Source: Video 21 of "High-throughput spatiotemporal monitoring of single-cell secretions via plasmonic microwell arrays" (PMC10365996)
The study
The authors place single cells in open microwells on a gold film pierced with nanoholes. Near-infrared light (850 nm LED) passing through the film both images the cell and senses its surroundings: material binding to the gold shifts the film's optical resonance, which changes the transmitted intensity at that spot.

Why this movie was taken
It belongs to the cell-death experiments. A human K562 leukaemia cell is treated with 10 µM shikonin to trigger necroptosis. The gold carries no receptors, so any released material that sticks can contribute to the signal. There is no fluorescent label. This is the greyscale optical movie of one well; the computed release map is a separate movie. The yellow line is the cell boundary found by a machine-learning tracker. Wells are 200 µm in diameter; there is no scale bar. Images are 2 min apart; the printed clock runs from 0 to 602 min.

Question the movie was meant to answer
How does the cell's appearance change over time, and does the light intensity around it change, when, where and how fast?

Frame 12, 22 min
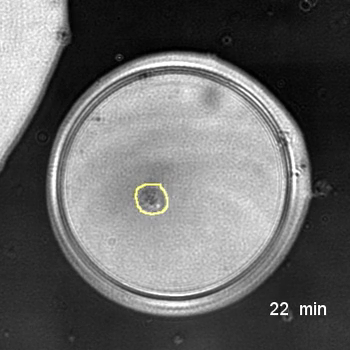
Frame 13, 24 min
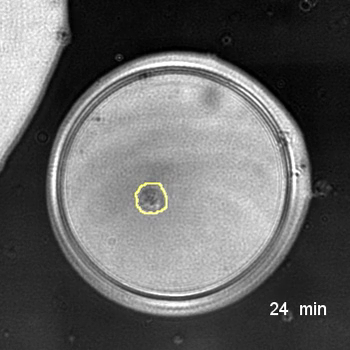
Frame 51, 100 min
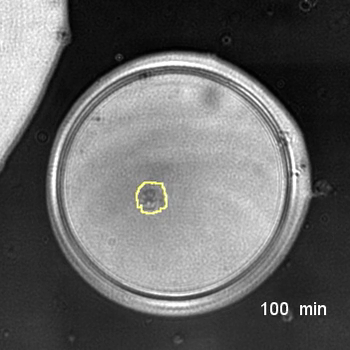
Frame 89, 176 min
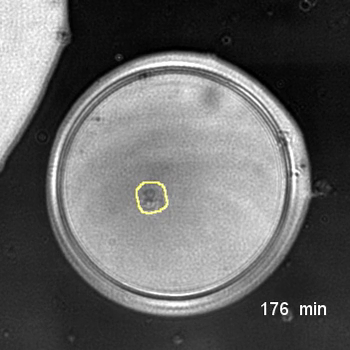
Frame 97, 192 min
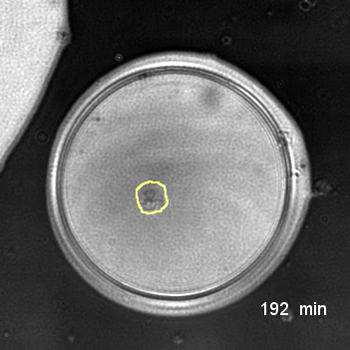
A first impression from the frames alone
The burst deposit is lopsided but the hours-long late gain is nearly even, so the two releases probably spread by different routes. Seen: the 22 min halo is deeper and longer toward the nearest wall, and by 24 min the new signal has filled in on all sides, including toward the well's centre. The notes measure the slow gain after about 1 h as nearly even around the corpse. Known: wall confinement or unevenly responsive gold should bias both phases in the same direction. Inference: the lean may belong to the rupture itself, for example a directed outflow from a local membrane tear or a brief drift, followed by diffusion from a leaky residue. This weakens the wall-confinement reading in my summary. Caveats: gold on the wall side may be nearer saturation, which would flatten late gains there, and the companion well also leans toward its wall.

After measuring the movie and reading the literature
Dying cell's burst and slow leak lean differently
In one leukaemia cell, material released when the cell burst stuck to the gold mostly on one side, while the slow build-up over the next nine hours leaned about a quarter turn away instead of being even; the original paper already describes a lopsided burst and a roughly symmetric slow phase, and the cause of either lean is untested.

First, what is missing. The claim that two releases spread by different routes needs a dose calibration of the bare gold, a membrane label, sub-second imaging and more wells. None exists here, so only the deposit patterns are seen.

A K562 leukaemia cell treated with shikonin collapses between 20 and 22 min and darkens the gold around it. The burst is lopsided: its first angular harmonic is 35 % of the mean, against essentially nothing before rupture, without image drift. This holds in 2 of 2 necroptotic wells; the apoptotic well has no halo. In this well the burst points up-left, 50-85° from the nearest wall, so "toward the wall" is loose. In the companion it lies within about 20° of the wall. A reflecting-wall model gives a lean of only 1-3 %, so confinement alone is too weak. By 24 min the signal has grown on all sides, most of all wallward.

The second half of the finding does not hold. The late gain is not even: it leans 34 % toward -57°, 17-29 % without correction or in grey units, and doubles from 6 % wallward to 12 % above the cell. Time blocks agree on the direction. Added to the burst it rounds off the total. This is 1 of 1 usable well; the companion's late change is about 1 %.

Three results count against a biological reading of the late lean. The gold beside the cell is dimmest in that same direction. Late and burst maps share some intermediate texture. And the companion's small residue also leans upward. If the late phase were truly even and merely read through uneven gold, the corrected burst would stay lopsided but swing close to the wall. Against this, brightness varies by only 3 % and explains little of the lean. Saturation correction with assumed ceilings makes the late lean stronger, not even.

For the burst, a tear or uneven permeabilisation is my first choice at 45 %; flow follows at 30 %, since the supplement admits medium sloshing on stage movement.

The paper already states the claim: asymmetric burst, non-uniform pores, then possibly symmetric gradual release, plotted cumulatively in Fig. 5c. Supplementary Fig. 12 does not show a tear. Two-timescale release is known. What is left is a caution from one well: the gradual increment is not symmetric as recorded, for a reason still unknown.

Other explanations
1. Wall confinement as main cause of the burst lean, 5 %. For: frame 13's outer ring fills wallward; Video 19's burst is within 20° of its wall; the gain-corrected burst points near the wall. Against: predicted lean more than ten times too small, recorded direction off axis. The model is 2D and untuned.
2. Flow or brief movement at rupture, 30 %. For: open-top wells; the authors wait one second after each stage move because the medium sloshes; the 2 min gap hides it. Against: the outline's bounding-box centre shifts only about 1 px across rupture, so no lasting displacement. Flow itself is untested.
3. Uneven or dose-dependent gold response shaping the late lean, about 30 %. For: gold beside the cell is dimmest near -52° (brightest 128±6°), matching the late lean; within-ring correlation of late gain with brightness -0.63 to -0.79; band-passed late and burst patterns share 4-14 px structure (r 0.44; late halves 0.65), and burst versus baseline is -0.25 to -0.33; Video 19's weak late residue also leans upward, -77°. Against: brightness varies only 3 %; as covariate it lowers the lean only from 3.05 to 2.76; late versus baseline texture is 0.02-0.04 in three bands, 0.28 in the finest; the paper found 11562±420 a.u. uniformity, but on functionalised gold.
4. Saturation on the burst side, 5 % as sole cause. Linearising with an assumed exponential ceiling of 45-100 % leaves a late lean of 0.37-0.50 turned to -70 to -89°, burst unchanged near -139°: it does not restore evenness nor a common direction. The ceiling is assumed, not measured.
5. Illumination drift, 5 %. Far region falls to 93.0 %, but the neighbour strip is uniform, -1.9 to -2.2 %.

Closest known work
Nearest: PMC10365996 (opened, source paper). Same cell, same asymmetric burst, then symmetric gradual release, same tear-like explanation. Left as new: only a measurement that the gradual increment leans too, in 1 of 1 well, cause unknown.
PMC6203740 (opened, keyword passages): burst (7.1 min) and sustained (109 min) HMGB1 release in necroptosis; same two time scales, but in different cells, one labelled protein, no directional analysis in the passages read.
PMC12021086 (opened, keyword passages): same type of sensor; IgM secretion from living cells starts slightly asymmetric on the Golgi side, then symmetric; not cell death.
PMC6551708, PMC6294780, PMC10307626, PMC12779560: search abstracts only, not opened; no directional burst-versus-late comparison there.

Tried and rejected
Rejected: image drift and camera saturation; illumination gradient; confinement alone; saturation restoring an even late gain (assumed ceilings; also matched-dose sectors). Not rejected: broad-scale or dose-dependent gold gain and flow at rupture. Robustness: five cell centres and two units keep the directions, but the late ratio falls from about 0.35 to 0.22 in grey units. Video 19 late change is too small to use. The Gaussian fit to frame 13 minus 12 failed and was ignored; decoding Video 22's colours gave centroids contaminated by the colour bar and was not used.

